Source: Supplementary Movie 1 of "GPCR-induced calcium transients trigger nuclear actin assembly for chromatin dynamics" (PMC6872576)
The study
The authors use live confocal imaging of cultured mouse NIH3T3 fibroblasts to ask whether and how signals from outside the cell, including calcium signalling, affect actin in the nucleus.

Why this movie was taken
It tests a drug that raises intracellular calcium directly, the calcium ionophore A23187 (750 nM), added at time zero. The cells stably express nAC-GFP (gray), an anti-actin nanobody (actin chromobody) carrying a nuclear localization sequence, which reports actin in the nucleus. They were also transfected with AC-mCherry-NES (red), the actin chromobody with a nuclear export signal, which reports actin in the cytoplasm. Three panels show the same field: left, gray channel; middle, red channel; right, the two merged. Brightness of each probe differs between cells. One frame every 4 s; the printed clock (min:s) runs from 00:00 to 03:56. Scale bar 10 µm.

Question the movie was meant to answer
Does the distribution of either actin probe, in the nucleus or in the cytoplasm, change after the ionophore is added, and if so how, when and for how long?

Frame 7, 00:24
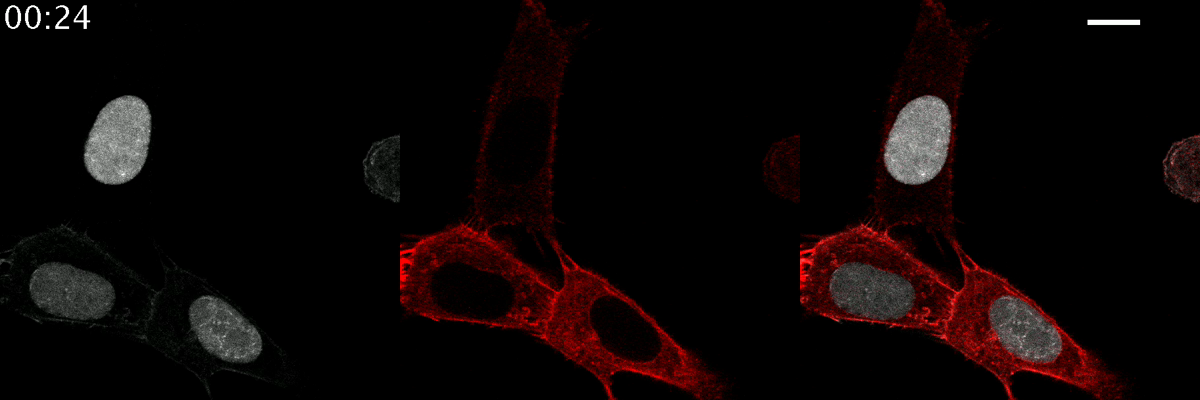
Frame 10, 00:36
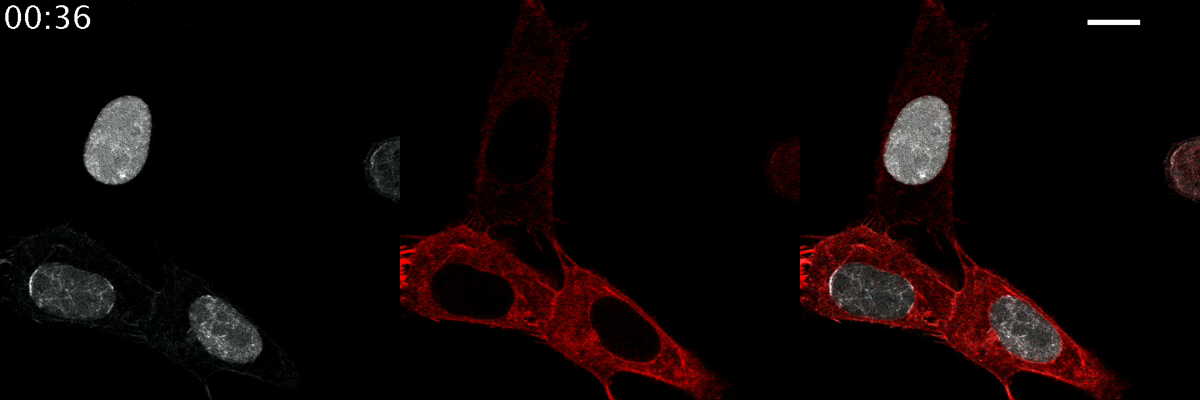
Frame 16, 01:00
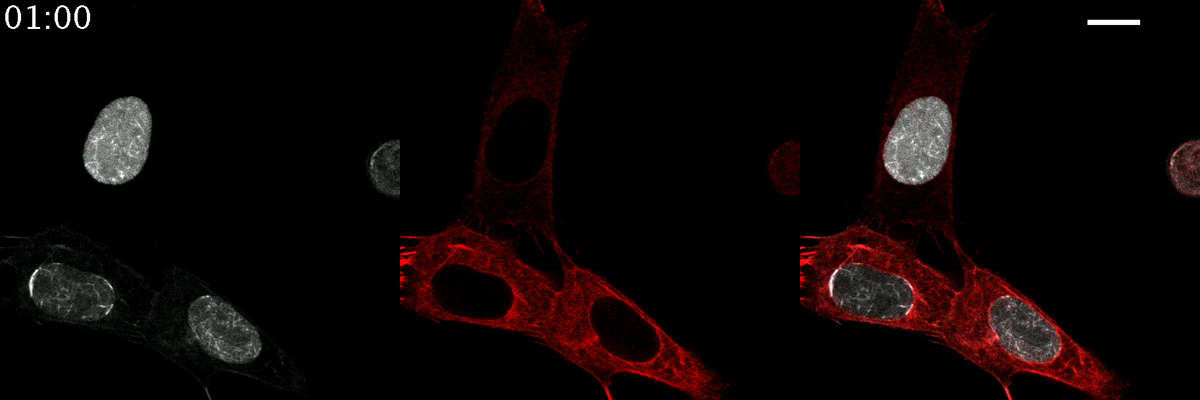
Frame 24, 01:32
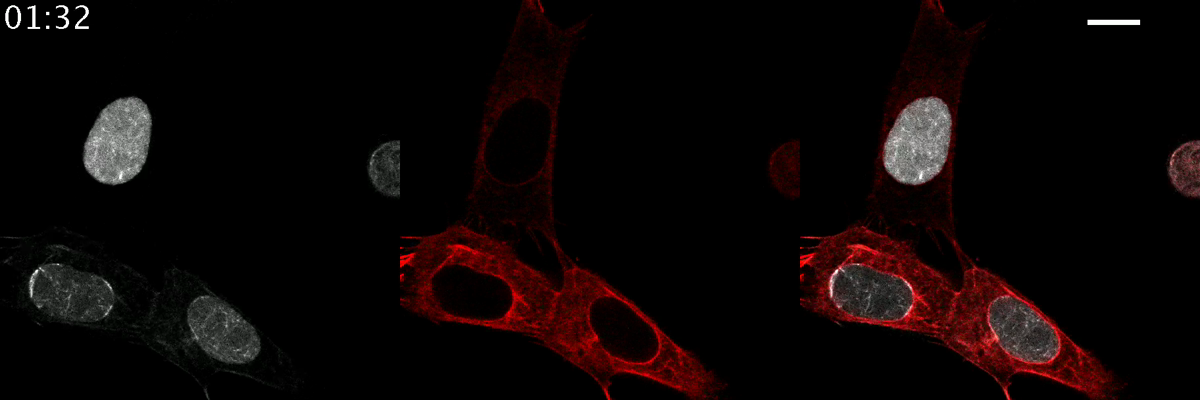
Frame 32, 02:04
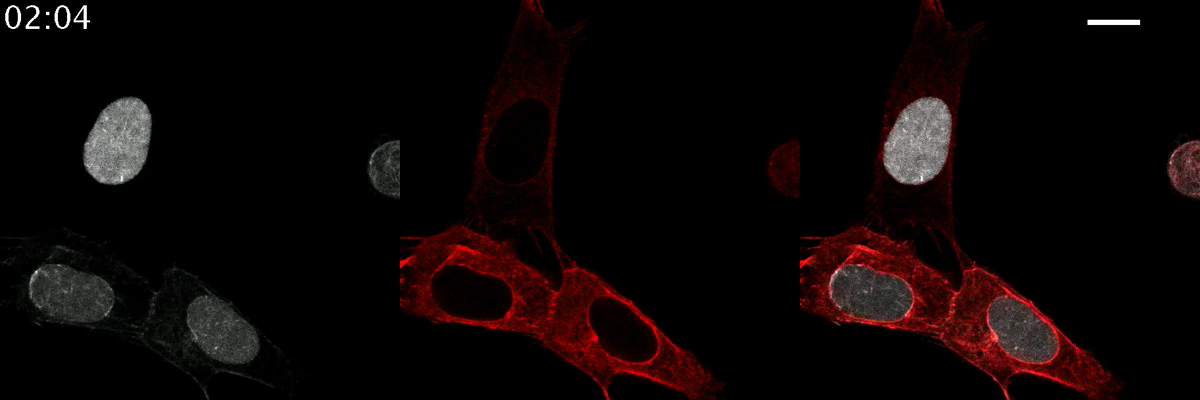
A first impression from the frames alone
Polar nAC-GFP rim that precedes the threads and outlasts them. Frames: a faint line at one pole at 00:24 becomes a bright rim at both poles by 00:36, thickens to about 01:32, and fades to traces by 02:28. It lies inside the AC-mCherry-NES edge, which has no equally bright polar caps. The other two nuclei show only weak or short rim signal. Known from other work: calcium-triggered filaments can emanate from the inner nuclear membrane. Inference: the rim may be an assembly site. Its restriction to the poles, where curvature is high, is not explained; polar enrichment of an envelope nucleator, local calcium release or envelope tilt could each cause it.

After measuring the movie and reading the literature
Calcium builds brief actin caps at nuclear ends
After a calcium-raising drug, 3 of 22 measured mouse fibroblast nuclei built a bright, patchy band of actin along the nuclear edge at one or both ends; it did not appear before the actin threads inside the nucleus in any of the three, and outlasted them in two.

The tests that would place this actin on the inner membrane, or explain its polarity (lamin marker, 3D, nucleator imaging in a capped nucleus), are not available here, and two of the reader's claims failed the tests that were. The rim does not precede the threads in any of three capped nuclei, and local curvature does not predict it.

What is seen is still real. When calcium is raised, the lower-left nucleus forms bright arcs of nuclear actin probe at both ends, about five times the interior level on the left and three on the right, while its upper long side does not rise. The other two nuclei show little. Arc and threads become unmistakable in the same frame, at 00:28, and reach half height together at 36 s. The left arc then lasts 12-20 s longer than the threads; the right arc only one or two frames longer; one interior rod outlives both.

Elsewhere, the Movie 2 nucleus has a cap at its pointed pole that peaks and fades before its threads. One of 18 measured Movie 8 nuclei, and one of four with threads, has a strong polar cap that outlasts its threads by 25 s. So 3 of 22 A23187-treated nuclei have caps, and 2 of those 3 outlast the threads. LPA gave 0 of 6 strong caps. INF2-knockout nuclei gave none confirmed in 24, with one weak non-polar hit uninspected; with so few caps in controls this says nothing firm about INF2.

Which side of the envelope? For the inner side: green peaks 0.3-0.4 um inside the crest of the cytoplasmic ring on the right, and red is weakest where green is strongest, unlike leaked probe on the known cytosolic rim. Against: on the left, green lies up to 0.23 um outside the half-height red edge. I put nucleoplasmic F-actin at about 65%. Interior probe falls 29% and recovers, as if recruited, but a neighbour falls without recovery, so bleaching contributes.

Why the ends remains open. Tilt in a single plane may add to it, though similarly elongated neighbours lack caps.

The paper reports filaments growing from the inner membrane with INF2 there, and Fig 1a shows a cap without comment. A later paper adds SUN2 and an INF2 increase at the rim. What is left as new is small: a described, occasional, patchy envelope-bound form of calcium-triggered actin in three nuclei, with variable lifetime and no lead over the threads.

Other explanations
1. Cytosolic-side perinuclear actin rim (INF2/CaAR) labelled by leaked nAC-GFP, about 25%. For: faint cortical green in this cell; a red ring forms in the same minutes; on the left the green peak coincides with or lies up to 0.23 um outside the half-height red edge; such a rim is well known. Against: the red probe should label it at least as well, yet it is weakest at the brightest green pole; cytoplasmic green is only about 5-10 gray levels.
2. Envelope tilt or sectioning making a wider rim look polar, about 30% as a contributor to polarity, under 5% as the whole signal. For: single plane. Against: no rim before the drug in the same nucleus; neighbours of eccentricity 0.81 and 0.75 respond without such caps. Not tested in 3D.
3. Low probe expression helps reveal it, about 30% as contributor: dimmest of three nuclei (54 against 77 and 132); but absolute gain is also larger.
4. Crowding or shape change of free probe, under 3%: cannot give a 5-fold rise with gaps.
5. Scaling, saturation, bleed-through or splicing, under 3%.

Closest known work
NEAREST: PMC6872576 (source, opened by passages and Figs 1, 3): same cells, probe and drug; INM-born filaments, INF2 dependence, and an uncommented cap in Fig 1a. Left as new: only the description and timing of caps in 3 nuclei.
PMC11549082 (Ulferts and Grosse 2024, opened by passages): same cells, A23187; SUN2 required; INF2 at the nuclear membrane increases within 60 s. No polar F-actin cap in passages read; figures not seen.
PMC5140269 (Wales 2016, opened by passages): calcium and INF2 make a transient perinuclear ring at the ER; not a nuclear probe.
PMC12868199 (Hadad 2026, opened by passages): perinuclear rim on the cytosolic side within seconds of ionomycin; this is rival 1.
PMC7028370 (starfish oocyte, abstract only): actin shell nucleated within the lamina by Arp2/3.
PMC12583611 (abstract only): nuclear F-actin by DIAPH1/3 after envelope rupture.
Shao 2015 PNAS: seen only as cited in checks, not opened.

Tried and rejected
Rim first, threads second: 0 of 3. A general longer cap lifetime: 2 of 3 only; Movie 2 goes the other way. Curvature: not significant in 0 of 3 nuclei. General polar enrichment: the 3 other thread-forming Movie 8 nuclei have pole 0.03-0.06 against side 0.05-0.13, and the 2 Movie 3 responders are mixed (pole 0.14 and 0.07, side 0.12 and 0.14). INF2 dependence of the caps from Movies 8 and 9: dropped as evidence, counts too small. Nuclear area growth: discarded, threshold follows interior brightness. First Movie 2 thread measure included background; replaced by a check. Movie 9 analysis crashed in a check and was rerun in a check. Movie 8 timing uses a fixed box, with position or focus shifts near frames 16 and 26. Movie 7 rim was not measured.

